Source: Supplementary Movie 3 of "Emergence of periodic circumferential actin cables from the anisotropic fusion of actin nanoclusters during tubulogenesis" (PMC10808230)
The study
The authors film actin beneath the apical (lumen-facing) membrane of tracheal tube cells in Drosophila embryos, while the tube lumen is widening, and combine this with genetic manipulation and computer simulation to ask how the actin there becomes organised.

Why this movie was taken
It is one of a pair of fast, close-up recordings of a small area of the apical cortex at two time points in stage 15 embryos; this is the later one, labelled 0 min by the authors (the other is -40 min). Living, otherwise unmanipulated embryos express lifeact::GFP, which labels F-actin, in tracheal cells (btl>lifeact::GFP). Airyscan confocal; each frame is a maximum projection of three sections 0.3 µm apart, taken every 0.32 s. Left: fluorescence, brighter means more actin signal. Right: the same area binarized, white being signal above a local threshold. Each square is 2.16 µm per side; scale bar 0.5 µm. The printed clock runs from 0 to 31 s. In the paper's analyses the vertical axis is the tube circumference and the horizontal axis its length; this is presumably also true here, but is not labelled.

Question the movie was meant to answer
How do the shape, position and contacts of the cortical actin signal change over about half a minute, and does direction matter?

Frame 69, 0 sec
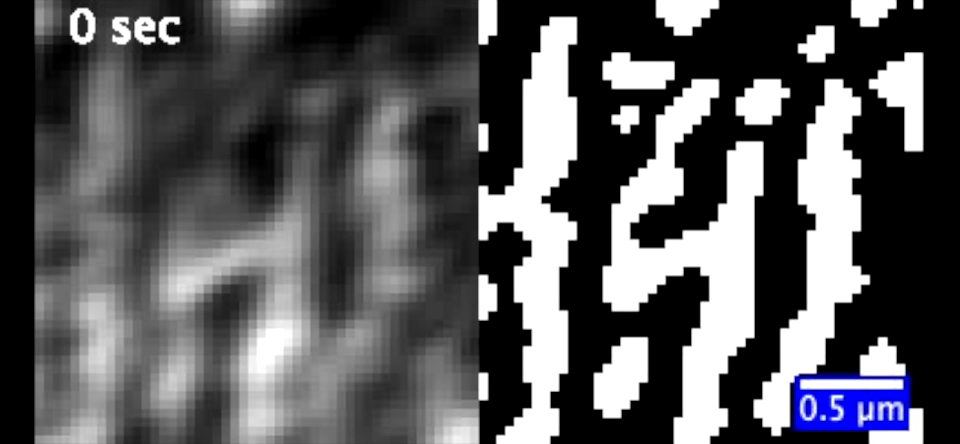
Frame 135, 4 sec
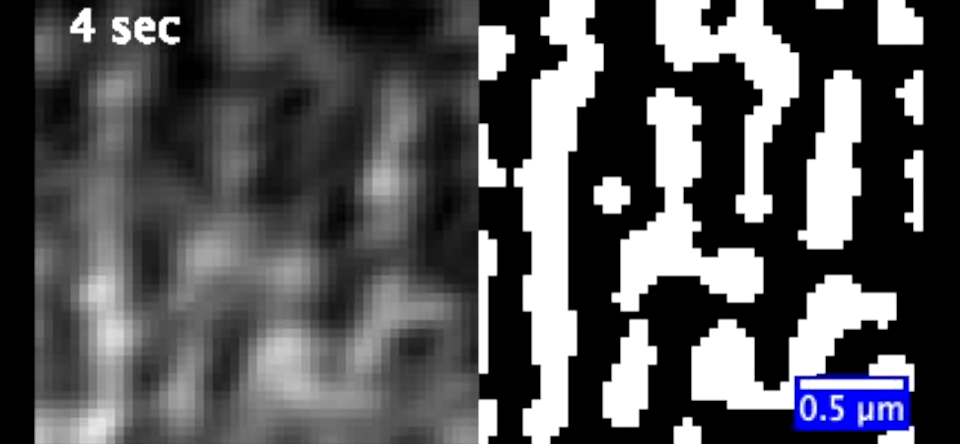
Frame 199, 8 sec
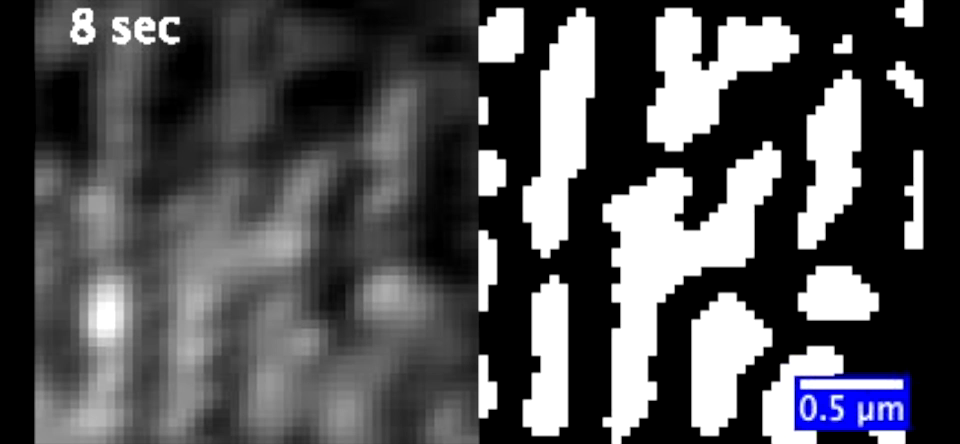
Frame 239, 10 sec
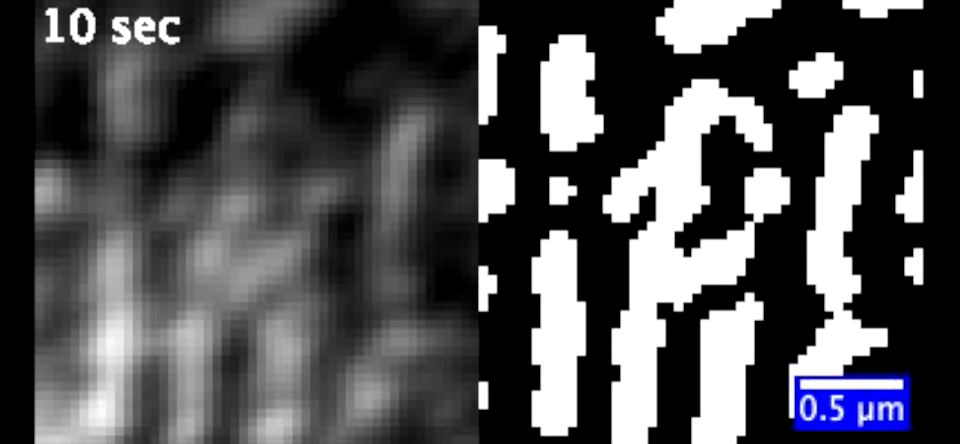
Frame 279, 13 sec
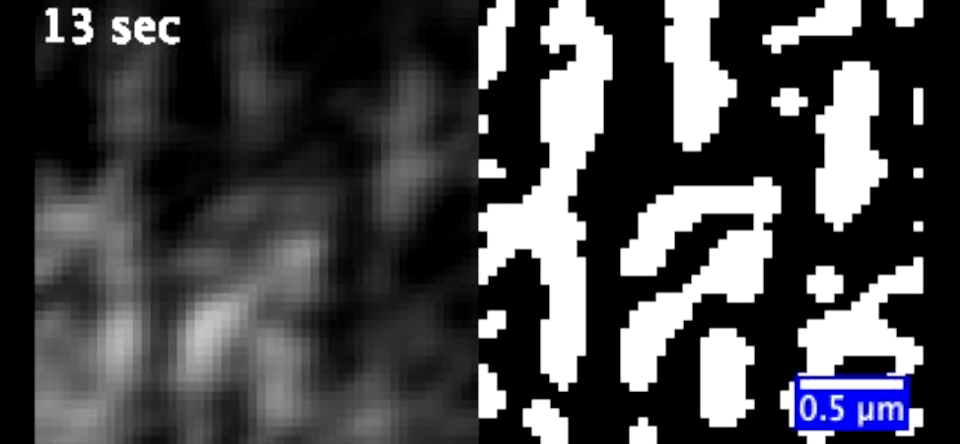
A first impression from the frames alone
Off-axis actin leans mostly to one side of the circumferential lanes, which suggests a handed (chiral) cortex. Frames: the links and oblique strands mostly tilt the same way relative to the lanes. This holds for the bridge at 0-10 s, the two oblique strands at 13 s, the slender strands at 14 s, the oblique body at 15-24 s, the side branch at about 4-7 s and the upper strands at 31 s. Opposite tilts appear mainly in single dim acquisitions, such as the mesh at 17 s. The flanking lanes stay nearly parallel to the presumed circumference, so a simple rotation or scan shear of the whole patch does not readily explain a tilt confined to the links. Knowledge: formin-driven and myosin-I-driven actin can behave chirally, and ectopic Myosin 1D twists Drosophila tracheal tubes. Inference: an off-axis population with fixed handedness could be a remnant of an earlier tilted array, or could reflect torque from formins or myosins. The study compares axes, and a symmetric measure such as alignment with the circumference would hide a signed tilt. One patch cannot separate this from local tube curvature or a slightly misaligned crop.

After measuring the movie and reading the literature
Slanted actin links partly follow the microscope's axis
Actin links in this patch of fly airway cell do lean to one side, but the image grain leans the same way and both flip together in a companion recording, so part of the lean comes from how the picture was taken and rotated, and what is left is one slanted structure in one patch, not evidence of a handed cell cortex.

In tracheal cells completing their circumferential actin cables, short links between cables lean to one side in this movie. The observation holds: '/' exceeds '\' in 99 of 99 acquisitions of this single patch, most strongly in the central region (59 deg at the top) and least in the left lane (84-85 deg).

The step to a handed cortex does not hold. First, what counts against my alternative: correcting for image grain removes only about a third of the lean here (0.66 to 0.47), all 16 overlapping 0-min windows of Movie 1 stay weakly positive (mean 0.18), and my corrected measure could not separate weak handed links from symmetric ones in simulation.

What is seen is this. The difference between successive acquisitions has a directional grain, stretched 1.39-fold along 32 deg in this movie and along 125 deg in the -40 min movie, where the apparent lean also reverses. Movie 1 shows the field's slanted edges. In 5 of 5 segments the cortical grain runs within 3 deg of the normal to those edges. In dim areas outside the tube cortex it does so within 7 deg, again 5 of 5, so cortical actin is not its source. Movie 3's patch lies in the last segment (match 0.906). I infer that the grain follows the scanned field, rotated to lay the tube horizontal; whether scanning or Airyscan reconstruction produces it is untested.

Such grain can tilt links more than lanes: simulated vertical lanes with directionless puncta gain a '/' excess of 0.43-0.56. Correction brings the whole-tube lean to -0.09 to +0.08 in 5 of 5 Movie 1 segments and Movie 2 from -0.42 to -0.05. These segments may come from one embryo.

In Movie 3 a slow oblique central structure remains: 0.65 centrally and 0.50 relative to the lanes. It is probably real, but it is one structure in one patch. A 4-deg lane tilt also inflates angles measured from vertical, and the tube borders diverge by several degrees. No torque, formin or myosin was tested.

The paper folds angles to 0-90 throughout and reports no sign. The nearest opened work has DAAM in left-right asymmetry and cites Myo1D and Myo1C twisting larval trachea in opposite directions, at another scale and stage. What is left is a caution: signed or oblique angles in these recordings need checking against the scan axis.

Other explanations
1) Handed cortex driven by formin or myosin I (about 4%). For: central tilt survives correction; 16 of 16 overlapping 0-min windows stay weakly positive; ectopic Myo1D/1C can twist trachea. Against: sign reverses with grain in Movie 2; 5 of 5 whole-tube segments near zero after correction, with mixed quarter values from -0.60 to +0.33; only one 0-min recording. 
2) Patch misalignment or tube curvature alone (about 10%). For: corrected lanes still run at 84-86 deg; tube borders at -6 and +5 deg; a 4-deg lane tilt in simulation gives 0.5-0.8 relative to 90. Against: central top strand at 64 deg after correction, and 0.50 relative to the lanes in the slow component. 
3) Real oblique actin in this patch accounting for nearly all of the lean, without any general hand (about 15%). For: correction leaves most of it; shared signal at 0.12-0.17 cycles/px stays at 59-63 deg for lags of 1-20 acquisitions. Against: right-lane and left-lane leans drop markedly on correction. 
4) Remnant of an earlier tilted array: no support; earlier segments have no corrected lean, though no such array was followed in time. 
5) Pure random noise: rejected, same tilt centrally in 10 of 10 blocks, but it is one object.

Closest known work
Nearest opened: PMC10808230 (source; text and figures): same recordings, unsigned direction only. 
PMC7200016 (passages opened): DAAM needed for left-right asymmetry; cites ectopic Myo1D and Myo1C twisting larval trachea in opposite directions. Same gene families and organ; differs in being whole-organ larval twist after overexpression, without signed embryonic cortical actin angles in the passages read. 
PMC4764556 (passages opened): tracheal actin rings perpendicular to the tube, taenidia helical; no signed sub-micrometre tilt in those passages. 
PMC10374968, PMC5955935: search summaries only. 
Left as new: only the caution that grain in these recordings follows the rotated field and biases signed angles. Searches for published reports of such a bias found none, but they were few.

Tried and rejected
- Synthetic validation of the corrected index failed to separate weak symmetric, '/'-only and '\'-only links (0.06, 0.00, -0.08); with strong links the modal-angle version failed because the mode jumped to them. The near-zero corrected values therefore do not exclude a weak handed population.
- Blur along the mirrored axis increases the lean (0.66 to 0.74; Movie 2 -0.42 to -0.57): this shows that direction matters, not that the correction is the right size.
- Movie 1 correction used strength from Movie 3 and axes from the field edges, so it is not an independent fit.
- Time averaging does not reduce the lean in Movie 3 (0.70-0.73): frame noise alone is not the cause.
- Movie 2 could not be placed in Movie 1 (best match 0.593); its scan axis is known only from its grain.
- Movie 1 segments may be the same embryo, and the video is compressed; five segments are not five independent animals.

